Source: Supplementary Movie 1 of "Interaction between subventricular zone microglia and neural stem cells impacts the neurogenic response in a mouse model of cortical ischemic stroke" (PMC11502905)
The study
The authors induce a cortical stroke in adult mice by photothrombosis (PT: light shone on the cortex after injection of the dye Rose Bengal). They study microglia and neural stem/precursor cells (NSPCs) in the subventricular zone (SVZ), a stem cell niche at a distance from the injury.

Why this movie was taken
To follow live how SVZ microglia and NSPCs behave around each other. It shows an acute 350 µm coronal brain slice from a Nestin-CreERT2-R26-tdTomato:Cx3cr1-EGFP mouse, 7 days after PT. Green is EGFP in Cx3cr1-expressing cells, here microglia; red is tdTomato in NSPCs and their progeny, switched on by tamoxifen before the stroke. Single panel, described as a 3-D view, from confocal z-stacks of a slice perfused at 35 °C. The methods give one stack every 2 min for 40–45 min, but the printed clock runs from 0 to 78 min. Scale bar 20 µm. No uninjured slice is shown in this file.

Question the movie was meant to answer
How do microglia move, change shape and position themselves relative to NSPCs in the SVZ after a cortical stroke, and what, if anything, happens between the two cell types?

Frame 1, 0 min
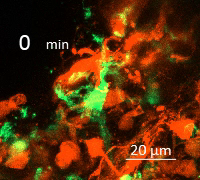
The SVZ is a germinal niche beside the lateral ventricle, where nestin-expressing NSPCs produce transit-amplifying cells and neuroblasts. Microglia live among them. In healthy brain, microglia survey their surroundings by extending and retracting processes within minutes, sensing cues such as extracellular ATP, and they can support neighbouring cells or engulf dying ones. Stroke can change both populations even in a niche far from the lesion, so the movie asks whether microglia seven days after PT merely patrol among NSPCs or engage particular cells.

The niche is already crowded with tdTomato-positive NSPCs or their progeny, some rounded and others with long processes; tdTomato records lineage, so it cannot say which are still stem cells. Among them, one EGFP-positive microglia has a soma about 10 µm across pressed against a tdTomato-positive cell body. It sends a stout process along a large, elongated tdTomato-positive cell and thinner, looping branches beneath that cell, as if partly enclosing it. This suggests close contact, perhaps the start of wrapping. The double-signal patches may be microglial membrane lying over NSPCs in depth, or tdTomato material already taken up; one view cannot separate these. Nor can stroke be credited with this arrangement without an uninjured slice.

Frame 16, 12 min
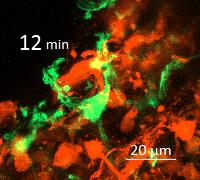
The microglia holds its soma against the NSPCs, its far edge shifting by no more than about 4 µm, while rapidly remodelling its processes, so it is probing and wrapping from a nearly fixed post. Its branch under the large elongated tdTomato-positive cell rounds that cell's far tip and, between 4 and 6 min, pushes out a bulbous end roughly 8 µm beyond it. That end flares into a thin sheet by 8-10 min, then becomes ruffled and hooks back beside the cell by 12 min. Branched-actin assembly probably drives these sheets, perhaps guided by purinergic cues from the NSPCs or from slicing damage.

Double-signal patches come and go within minutes at the elongated cell's middle (0-2 min and again 8-10 min) and near its junction with the stout process (from 4 min) while that cell stays put, favouring overlying microglial membrane over ingested material.

A neighbouring microglia extends a process toward the same group. Its tip reaches a tdTomato-positive process and, at 6 min, forms an EGFP cup about 5.5 by 8 µm over that process's bright end. By 8 min the tdTomato lies at the cup's edge, and by 10 min the EGFP is a compact ball beside a tdTomato process that is still there. This looks more like an aborted cup than uptake, though a small piece could have been taken; zebrafish microglia abort about 40% of the cups they form on dying neurons (PMC9674339).

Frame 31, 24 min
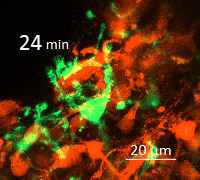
The anchored microglia now closes around the large elongated tdTomato-positive cell from both sides. Its lower branch first draws in the ruffled tip beyond that cell's far end. By 18 min a second front emerges from the stout process, and by 20 min it runs along the cell's free edge to meet the lower branch. It advances roughly 10 µm or more in 2 min, then swells and ruffles into fingers by 24 min. The side arm from the same process, which had spread until 16 min, meanwhile collapses to a stalk, losing about two-thirds of its EGFP area between 18 and 24 min, so the microglia may be redirecting membrane and actin toward this contact.

The double signal spreads with the new front, further favouring overlying microglial membrane. The enclosed cell stays put and intact: this is wrapping, without evidence of engulfment, and in projection the ring may not be closed in depth.

The neighbouring microglia elongates and shifts its body about 3 µm, and the tdTomato-positive body overlapping it separates from the cell below by 20-22 min. From 20 min an EGFP process touches another tdTomato-positive cell. That cell was already lengthening before any visible contact, from about 11.5 µm at 0 min to 13.8 µm at 18 min, and is 15.5 µm long by 24 min; contact did not start the stretch, though it could have added to it.

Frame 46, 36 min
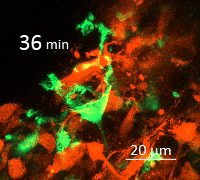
The anchored microglia lets go of part of its wrap, so the enclosure was reversible contact rather than a step toward engulfment. Its ruffled front along the free edge of the elongated tdTomato-positive cell dwindles, most clearly after 30 min, leaving a strip near the stout process by 36 min. The double signal shrinks with it and uncovers an intact cell, strong support for overlying membrane.

As that front withdraws, the thinned side arm revives: it thickens from 28 min and spreads at its end by 34-36 min, beside a ruffled patch probably linked to it. This reciprocal change fits branches competing for membrane and actin, but does not prove it. The lower branch still holds the cell's far tip, and loops beneath surround a small tdTomato fragment of unknown fate.

A rounded tdTomato-positive cell that overlapped the neighbouring microglia's soma slides clear of it by 36 min, moving about 5 µm while the soma barely moves. Their double signal was therefore mostly overlap in depth, not ingested material. Such travel suits a neuroblast: in adult SVZ slices neuroblasts migrate while stem and progenitor cells stay put (PMC2780296). Close by, an EGFP ring about 4 µm wide at 28 min, its hollow free of tdTomato, shrinks by 30 min, perhaps an empty cup or a ruffle. Another EGFP-positive mass, of unclear origin, gathers into a 5 by 9 µm body against the stretched tdTomato-positive cell.

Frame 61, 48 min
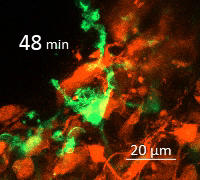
The anchored microglia now shifts its exploration outward. Its side arm throws a ruffled sheet well beyond the elongated tdTomato-positive cell by 38 min and keeps it there, reshaping it constantly; by 40 min arm and ruffles are clearly continuous, confirming the suspected link. Meanwhile the lower branch loses its broad end, straightens and thins to a stalk at that cell's far tip. The inner loops touch the cell's underside at 38-42 min, flare near its tip at 46 min, then fold back against the soma. The cell remains in place, and the small tdTomato fragment persists among the loops, so neither shows clearance.

Nearby, the EGFP body keeps its hold on the stretched tdTomato-positive cell while flattening, forming a ring at 44 min and unfurling a thin arc by 46 min. This ring opened rather than sealing, as ruffles and aborted cups both do.

The rounded tdTomato-positive cell flattens into a crescent at 38-42 min and slides about 4 µm back until it overlaps the neighbouring microglia's soma again by 44-48 min. The soma barely moves, so it is the tdTomato-positive cell that is travelling past a stationary microglia, and their renewed overlap does not establish uptake.

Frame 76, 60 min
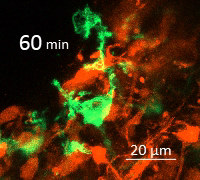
The anchored microglia now fires sheets from its own body in quick succession, testing several directions while keeping one lasting grip. A thin-edged sheet covers the elongated tdTomato-positive cell's far tip at 50 min, a veil flares from the opposite side of the soma at 52 min, and membrane spreads at the stout process's base at 54 min. At 58 min a circular ruffle about 10 µm across rises over the cell's underside, its nested arcs perhaps one moving edge caught at successive depths; it collapses by 60 min. Such short-lived sheets fit Rac-driven actin bursts, and circular ruffles elsewhere can take up fluid as they collapse (PMC5481797). A 3-4 µm gap in the soma at 60 min holds no tdTomato and could be a vacuole or a ruffle's opening.

The grip is an EGFP collar about 5 µm across, condensed by 52-54 min from the remaining wrap at the side arm's foot and held to 60 min over an undimmed part of the elongated cell. The wrap partly returns beside it at 58-60 min, while the side arm opens into a broad, thin-rimmed sheet, so the two need not compete. Cell and fragment both persist.

Nearby, the EGFP body collapses its arc, then reaches a second tdTomato-positive cell. The rounded tdTomato-positive cell emerges on the other side of the neighbouring microglia's soma by 56 min, so it has passed the soma without being retained.

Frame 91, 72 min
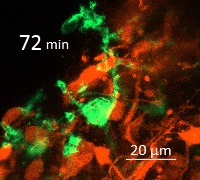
The anchored microglia makes and abandons long probes within minutes, still without consuming an NSPC. Its lower branch flares at 62 min, grows into a broad blade about 13 µm beyond the elongated tdTomato-positive cell's far tip by 66 min, then withdraws roughly 8 µm in 2 min and thins to a knobbed stalk. Actin assembly probably drives the advance and contraction the withdrawal. The side arm keeps throwing sheets meanwhile. The returning wrap recedes by 62 min, but the 5 µm EGFP collar at the arm's foot stays on the elongated cell throughout, so a stable hold coexists with fast probing elsewhere on the same microglia.

The gap in the soma becomes a ring at 62-64 min and disappears by 68 min, and new rings rise at 70 min, favouring repeated ruffles over a lasting vacuole. The elongated cell and tdTomato fragment remain.

Near the neighbouring microglia, EGFP encircles a bright tdTomato speck at 62 min but opens by 64 min; the speck then dims and is not visible by 68 min, so uptake, breakup and loss from view are all possible. The rounded tdTomato-positive cell is nearly free of overlap with that microglia's soma by 68 min, again arguing against its uptake. The EGFP body loses its second contact by 62 min.

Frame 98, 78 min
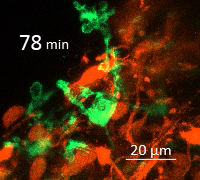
The microglia end the movie still anchored among the NSPCs and still folding their membrane into cups and sheets, many with nothing inside. The anchored cell's side arm gathers into a compact ruffle by 74 min, then splits into lobes, one forming a ring about 6 by 4 µm at 76 min and 4-5 µm across at 78 min. A process near the neighbouring microglia slims by 76 min, then sprouts a 5-6 µm loop by 78 min. Neither ring holds visible tdTomato, so cup-like shapes here need no NSPC target; sampling of surrounding fluid is possible.

Contact with NSPCs is renewed too: the lower branch thickens, and inner loops broaden beneath the elongated tdTomato-positive cell, while the EGFP collar at the side arm's foot holds. The EGFP body reaches away at 74 min, recoils by 76 min, then spreads a fingered sheet over the stretched cell.

The followed NSPCs and the tdTomato fragment remain. The elongated cell's bright area is about a third smaller than at the start and its limb beside the stout process is faint, but tdTomato has dimmed in several other cells too, so focus or bleaching may explain this as well as removal could. Across 78 min the movie shows sustained, mostly reversible contact without demonstrated engulfment; its function, and any dependence on stroke, remain open.

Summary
SVZ microglia stay at their posts among NSPCs and meet them with fast-changing processes, probably driven by branched-actin assembly. The main microglia holds its soma beside the same tdTomato-positive cells from 0 to 78 min, shifting only a few micrometres. Its lower branch ruffles at the far tip of a large elongated tdTomato-positive cell by 12 min. A second front leaves the stout process at 18 min and nearly encloses that cell by 24 min. The wrap recedes by 36 min, uncovering an intact cell, and returns only partly at 58-60 min. What remains condenses by 52-54 min into a 5 µm EGFP collar that lasts to the end. Meanwhile the side arm, thinned at 24 min, revives and spreads outward from 34 min. From 50 min sheets and circular ruffles also rise over the soma, and a 13 µm probe comes and goes at 62-72 min.

A neighbouring microglia shifts its body about 4 µm by 24 min and then stays, while a rounded tdTomato-positive cell slides clear of it by 36 min, back across it by 48 min and out on the other side by 56 min. An EGFP body stays against a stretched tdTomato-positive cell from about 36 min. The followed NSPCs remain visible, so contact is sustained overall but locally reversible.

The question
The movie answers this partly. It is clear on behaviour: the main microglia keeps its position, remodels its processes within 2 min, and repeatedly touches and partly wraps NSPCs or their progeny (0, 18-24, 58-60 and 78 min). The wrap's release by 36 min shows that it is reversible, and the passing tdTomato-positive cell (24-56 min) shows that double signal can be overlap in depth. The authors' legend calls the scene phagocytosis of an NSPC. Wrapping, the cup over a tdTomato process at 6 min and the lasting collar fit an attempt, but no cup is seen to seal and carry a cell inward. The elongated cell's bright area shrinks by about a third, yet other tdTomato cells dim too, and small-scale uptake, such as of the speck lost after 64 min, cannot be excluded. Signalling is not reported. In spinal slices, cups form and retract within about 4 min and are commoner near injured neurons (PMC7250868), so activation is plausible here; but slicing itself can activate microglia, and without uninjured slices stroke cannot be credited. One field, with few cells, limits generality.

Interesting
1. Rings without visible tdTomato form at the side arm and neighbouring process (76-78 min), and rings appear over the soma at 60-66 and again at 70-78 min. They could be macropinocytic cups, or simply ruffles. Form: confident; fluid uptake: unsure. Test: fluorescent dextran with a membrane reporter, with and without Rac or PI3K inhibition.

2. The side arm loses about two-thirds of its area as the wrap advances (18-24 min) and regrows as it recedes (28-36 min), suggesting branches share limited membrane or actin. Confidence is low, because the relation fades later and both expand at 58-60 min. Test: quantify branch volumes in 3-D across many cells, then locally ablate or stimulate one branch with ATP.

3. The NSPC lineage is itself mobile. One tdTomato-positive cell travels past a still microglia, as a neuroblast might. Another lengthens from 11.5 to 13.8 µm before visible microglial contact at 20 min, reaches 19 µm by 36 min, and is back to 14 µm by 78 min. Contact did not start this stretch, but may modify it; causality is very uncertain. Test: compare shape and speed in contacted and matched uncontacted cells, in stroke and uninjured slices, with and without microglial depletion.

